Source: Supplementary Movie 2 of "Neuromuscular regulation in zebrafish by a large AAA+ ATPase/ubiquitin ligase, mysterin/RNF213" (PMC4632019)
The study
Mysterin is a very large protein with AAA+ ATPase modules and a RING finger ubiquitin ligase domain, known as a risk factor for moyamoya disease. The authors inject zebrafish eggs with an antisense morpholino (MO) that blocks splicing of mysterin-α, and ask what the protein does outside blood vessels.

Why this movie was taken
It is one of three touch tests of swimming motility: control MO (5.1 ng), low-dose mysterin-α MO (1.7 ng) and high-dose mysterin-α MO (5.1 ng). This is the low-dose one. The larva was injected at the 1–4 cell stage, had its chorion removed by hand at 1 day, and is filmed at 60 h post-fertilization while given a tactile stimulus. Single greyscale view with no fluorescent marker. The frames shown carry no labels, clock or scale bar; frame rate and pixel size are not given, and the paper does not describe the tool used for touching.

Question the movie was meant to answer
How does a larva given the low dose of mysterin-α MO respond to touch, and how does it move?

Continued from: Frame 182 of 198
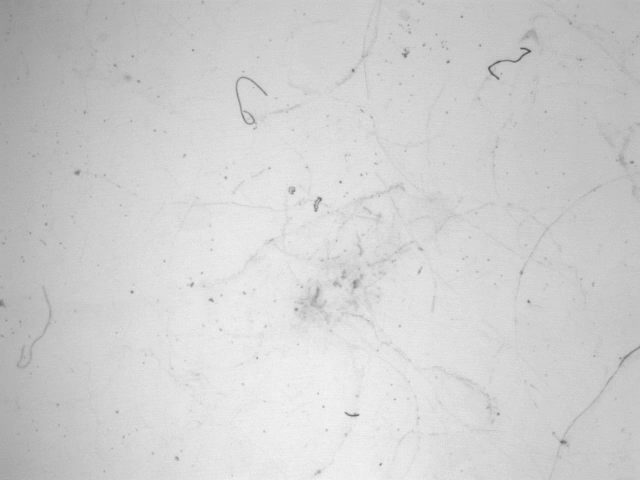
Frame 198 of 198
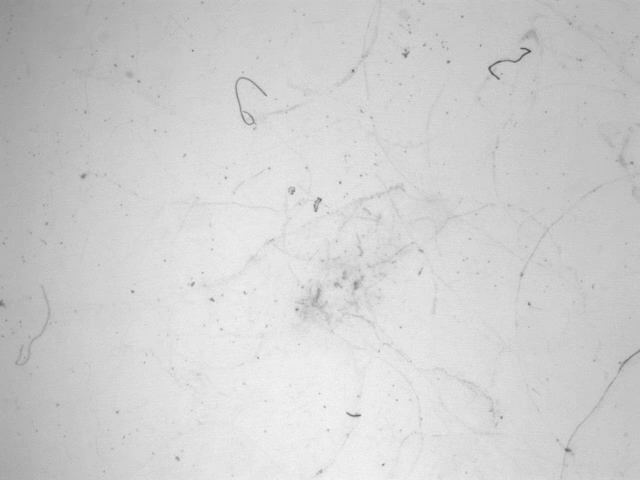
The larva stays out of view to the end of the movie, so these last frames show nothing more of its nerve or muscle activity. It does not loop back into the field, which fits a swim carried away from the touch, but it could equally have stopped, sunk or kept beating just beyond the edge. The length of the bout therefore has only a lower limit: the larva was still beating as its tail left.

One touch led to a sustained swim with alternating bends, so sensation, central rhythm and muscle contraction were working. They did not work as strongly as in the control larva, which swims about three to four times faster in body lengths per frame and gains about twice as much per beat. That fits a partial motor deficit at the low dose. It could lie in spinal drive, neuromuscular transmission or muscle force, or follow from a bulkier, less stable body; a gentler touch could also have evoked a weaker response. One larva per dose, each touched differently, cannot separate these.

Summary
A touch on the tail normally excites sensory neurons in the skin, whose signal passes through hindbrain and spinal circuits to motor neurons and segmented trunk muscle. The larva lay still until about frame 39, when the probe began to push its tail, and the body pivoted passively without contraction. At about frame 53 the trunk began to bend actively; the tail slipped free and the larva moved off head-first. Bends alternated between sides and travelled from head to tail, as expected if spinal circuits recruit left and right muscle in turn with a delay down the segments. Each full beat took five to six frames from about frame 81 to 114, lengthened to about eight and a half between frames 127 and 144, and returned to about six before the exit. Forward speed fell to about half and recovered with it. The larva rolled repeatedly, which made bends on one side look shallower until deep ones appeared from frame 131. It was still beating as the last of its tail left the field at about frame 181.

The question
At the low dose, this larva responds to touch with a sustained, forward, alternating swim that carries it out of view, so touch sensation, central rhythm and muscle contraction all work. The escape is clearly weaker than that of the control larva. The control curls through roughly 150 degrees as its swim starts, beats about every three frames early on, gains about 0.35 of its body length per beat and has left its field within about 30 frames of its first bend. This larva opens with bends of about 30 degrees, beats every five to six frames, gains about 0.16 to 0.18 per beat while its rhythm is steady, and stays in view for about 128 frames, on a longer path. Distance per beat does not depend on frame rate. The authors describe the control as leaving within 150 ms, which implies about 5 ms per frame; if this movie shares that rate, this larva beats at roughly 35 per second, slowing to about 24. Zebrafish larvae of 4 days swim mainly at 20 to 40 beats per second (PMC7029186), so the rate is not abnormal in itself, only low beside this control. The authors also describe the low-dose response as much less than in controls.

The cause stays open. Weaker drive, transmission or muscle would all fit, and so would drag and instability from a bulky yolk. The probe also swept the control's tail more briskly. One larva per dose, with no measure of mysterin-α loss, cannot decide between these.

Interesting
First, the larva rolls repeatedly, at times in phase with the tail beat (frames 97–106) but not always (frame 109), whereas the control stays nearly upright. Age and an uninflated swim bladder alone therefore do not explain it. This larva's yolk is about a third wider for its body length than the control's, so slower development and passive instability are likely; a vestibular effect is possible. Confidence is high in the rolling, low in its cause. Side-view filming of stage-matched control and morphant larvae, with tests of righting, would help.

Second, about 14 frames of pushing passed before the larva swam, and no tight C-bend was seen although every frame was examined; the control bent within about three frames of its tail being moved. Slow contact may have stayed below threshold, or the fast escape pathway may have been recruited less. Confidence is low because the stimuli differed. Calibrated taps with high-speed video, and Mauthner calcium imaging, would test this.

Third, one touch drove about twenty beats without a pause, with a transient slowing about two beats long. Long swimming episodes are usual at 2–3 days, before shorter beat-and-glide bouts develop (PMC7029186). The recovery argues against simple fatigue. Confidence is moderate. Bout length and beat rate could be compared across ages and doses, with motor nerve recordings.

